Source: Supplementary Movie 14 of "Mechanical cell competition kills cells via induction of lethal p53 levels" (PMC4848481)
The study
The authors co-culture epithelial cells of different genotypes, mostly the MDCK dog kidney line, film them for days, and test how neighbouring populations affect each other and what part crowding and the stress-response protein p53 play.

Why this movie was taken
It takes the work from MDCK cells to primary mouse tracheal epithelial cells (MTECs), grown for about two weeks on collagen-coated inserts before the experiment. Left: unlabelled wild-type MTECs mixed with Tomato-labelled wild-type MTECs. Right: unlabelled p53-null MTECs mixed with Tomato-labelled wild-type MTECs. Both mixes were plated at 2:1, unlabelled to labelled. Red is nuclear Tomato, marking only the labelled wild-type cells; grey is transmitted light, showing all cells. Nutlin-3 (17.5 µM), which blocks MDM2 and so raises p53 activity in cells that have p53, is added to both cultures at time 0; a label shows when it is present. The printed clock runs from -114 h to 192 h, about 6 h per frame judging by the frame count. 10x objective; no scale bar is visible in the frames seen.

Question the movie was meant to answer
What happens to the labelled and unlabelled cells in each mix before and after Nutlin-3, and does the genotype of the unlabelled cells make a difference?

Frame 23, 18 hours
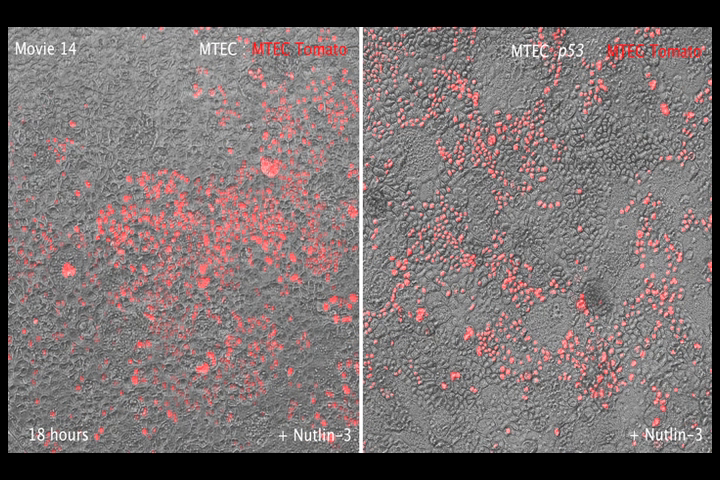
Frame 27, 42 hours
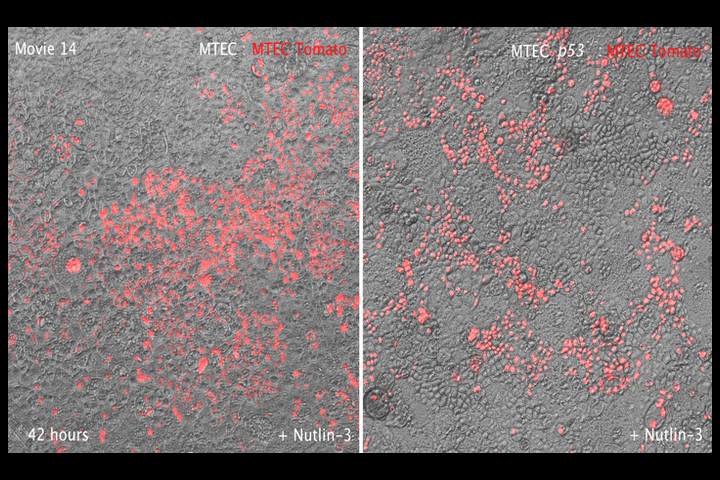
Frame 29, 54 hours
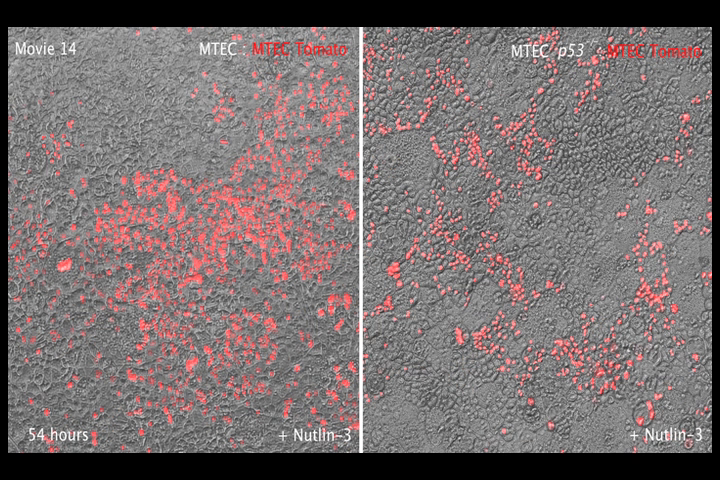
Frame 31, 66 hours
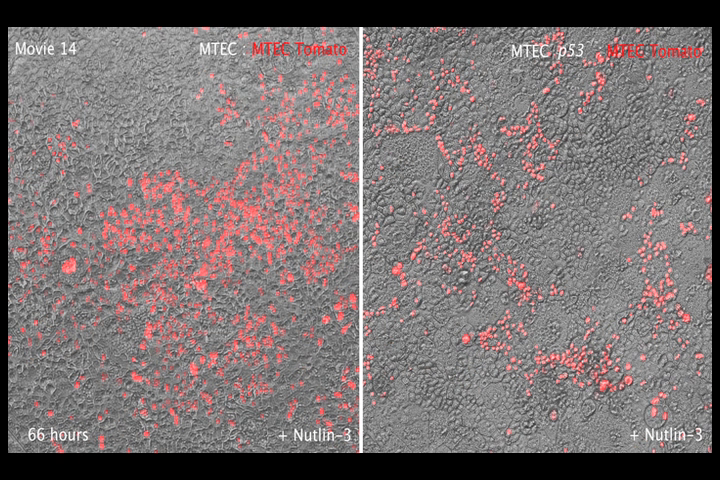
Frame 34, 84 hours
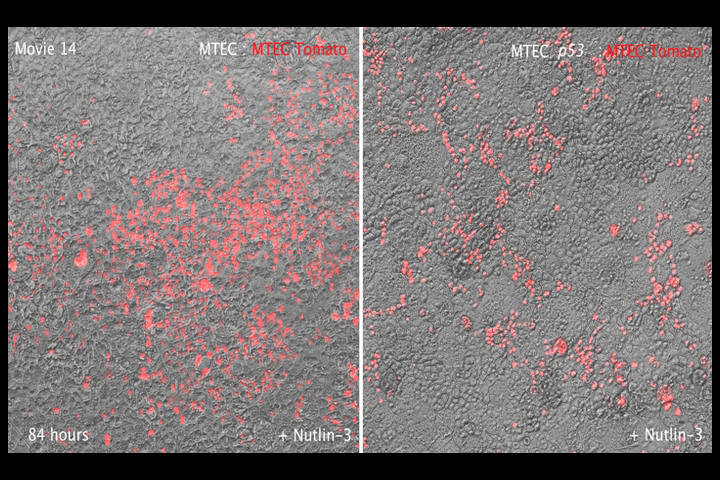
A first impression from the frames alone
Wild-type Tomato groups are packed tighter for about a day before their cells disappear. Seen: from about 24-30 h the Tomato groups narrow, and by 60-66 h the lower group is a dense band with little change in total Tomato nuclear area. It then thins to a broken scatter by 84-90 h. Known: high p53 makes MDCK cells hypersensitive to crowding. Inference: compaction comes before loss in primary airway epithelium, so it could be a cause of loss rather than a result of it. The lag also suggests that raised p53 alone is not quickly lethal. The dense wild-type patch under the same drug does not follow this sequence. An alternative is that p53-high cells contract or cluster by themselves, without being pushed.

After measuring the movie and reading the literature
Airway cell patches shrink as they die
In one filmed field, after p53 was raised, patches of normal mouse airway cells among p53-lacking cells drew together while they were being lost; a separate day of tighter packing before the loss was not found, and whether the shrinking causes the loss is untested.

Nutlin-3 raises p53 only in cells that have it, so in the p53-null mix the Tomato wild-type cells are the vulnerable party. The first reader saw their groups tighten for about a day before disappearing and inferred that compaction could cause the loss. The tests that would settle cause (density of all nuclei, time of death, blocking death) cannot be run on this movie, and the one predictive test available did not support it.

The tightening itself is real, in one field. I followed Tomato nuclei and measured the area spanned by tracked neighbours. From 12 to 48 h it shrank to 0.91 (CI 0.88-0.94), against 0.99 in the wild-type mix under the same drug and 1.00 before drug. Of 344 neighbourhoods 46% shrank by more than a tenth, against 13% of 518 in the control. Transmitted light alone shows Tomato-rich zones converging in 14 of 14 steps from 12 to 96 h. Matching spread of p53-null zones exceeds the control only at 24-48 h.

The sequence is not as described. Tomato count is flat to 18 h (672), then 643 at 24 h, 606 at 30 h and 459 at 66 h. Contraction to 66 h is about 11% against 32% loss, so wild-type cells have on average fewer wild-type neighbours. The lower band keeps its crowding while losing cells, but its peak barely exceeds its pre-drug maximum. A lead of one or two frames is suggested by light-only flow at 12-18 h; the nuclear evidence for that step is marginal, since one pre-drug step also excluded 1.

Cause is open. Contraction is strongest where neighbours vanish, as gap closing predicts, and cells about to vanish were scarcely more compressed than those kept, with a similar gap before drug. Isolated cells were lost most readily at 30-78 h, although at 0-24 h the densest were also lost more. Extruded cells may stay in view until medium changes, so true death may precede the count. The control argues against spontaneous contraction of p53-high cells, not against contact-triggered self-compaction.

The kind of event is known. The paper states that compaction precedes elimination in scribKD MDCK cells and plots compaction for p53/MDCK. Movie 13 shows it by eye, though its spacing measure is confounded by growth. For tracheal cells it plots only labelled density or number at four time points. What remains new is a measured contraction, concurrent with loss, in one field of primary airway cells.

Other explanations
1. Gap closing: cells die, survivors and p53-null cells fill the space, so contraction results from loss. For: contraction scales with neighbours not kept (J 0.993 with at least 90% kept, n=225; 0.948 with 65-80% kept, n=930); by 24 h accumulated contraction (about 2%) no longer exceeds loss (about 5%). Against: convergence at 12-18 h while the count is flat (676->672), but extruding cells may still be counted, and deformation itself breaks tracks. About 35%.
2. Self-contraction of p53-high cells. Against it as a cell-autonomous effect: the wild-type mix, in which every cell can raise p53, keeps J near 1. Self-compaction triggered by contact with p53-null cells is not excluded, and the paper leaves pushing v self-compaction open for scribKD. About 10%.
3. Apparent narrowing from selective loss of edge or sparse cells. For: sparse-first thinning gives similar peak density and footprint in the lower group, and isolated cells are lost most at 30-78 h. Against: it cannot make tracked survivors approach each other or transmitted-light texture converge. It may account for much of the visual narrowing, but under 5% as the whole explanation.
4. Drift, focus, display, bleaching. Stage jumps are shared by both panels and were corrected; the control panel stays near 1. Under 5%.

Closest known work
Nearest: PMC4848481 (source; opened). Same: compaction precedes elimination of scribKD MDCK, and Nutlin-treated wild-type MDCK are compacted and eliminated by p53-null cells. Differs: MDCK, not primary airway cells; no MTEC compaction measured. What is left as new is a strain measurement and timing in 1 MTEC field.
PMC8137148 (passages opened): loser density rises about fivefold in MDCK scribKD competition and apoptosis depends on density, citing Bove et al. 2017. Differs: scribble, density-dependent death resolved.
PMC9091983 (opened): p53-high leader cells are cleared by competition after wound closure. No compaction measurement.
PMC12133594 (abstract only): mechanical competition set by force transmission.
PMC8510697 (abstract only): models crowding responses of p53-mutant clones in squamous epithelium.
One search for p53 competition in airway cells returned nothing closer.

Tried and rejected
- Paired nearest-neighbour distances as strain: biased upward by choosing short pairs, including in controls; replaced by local affine strain.
- Mean Tomato density and NN distances: insensitive on synthetic shrinkage.
- Single-nucleus area: no clear change, 15-16 px from drug to 84 h.
- Density or prior strain as predictors of individual loss: no usable signal.
- First thinning-null run gave no output; rerun as a check.
- 'Little change in total Tomato nuclear area' by 60-66 h: rejected (-25%).
- My earlier wording that p53-null zones expand throughout: narrowed to 24-48 h.
- My earlier wording of a clear 12-18 h onset: narrowed to suggestive.

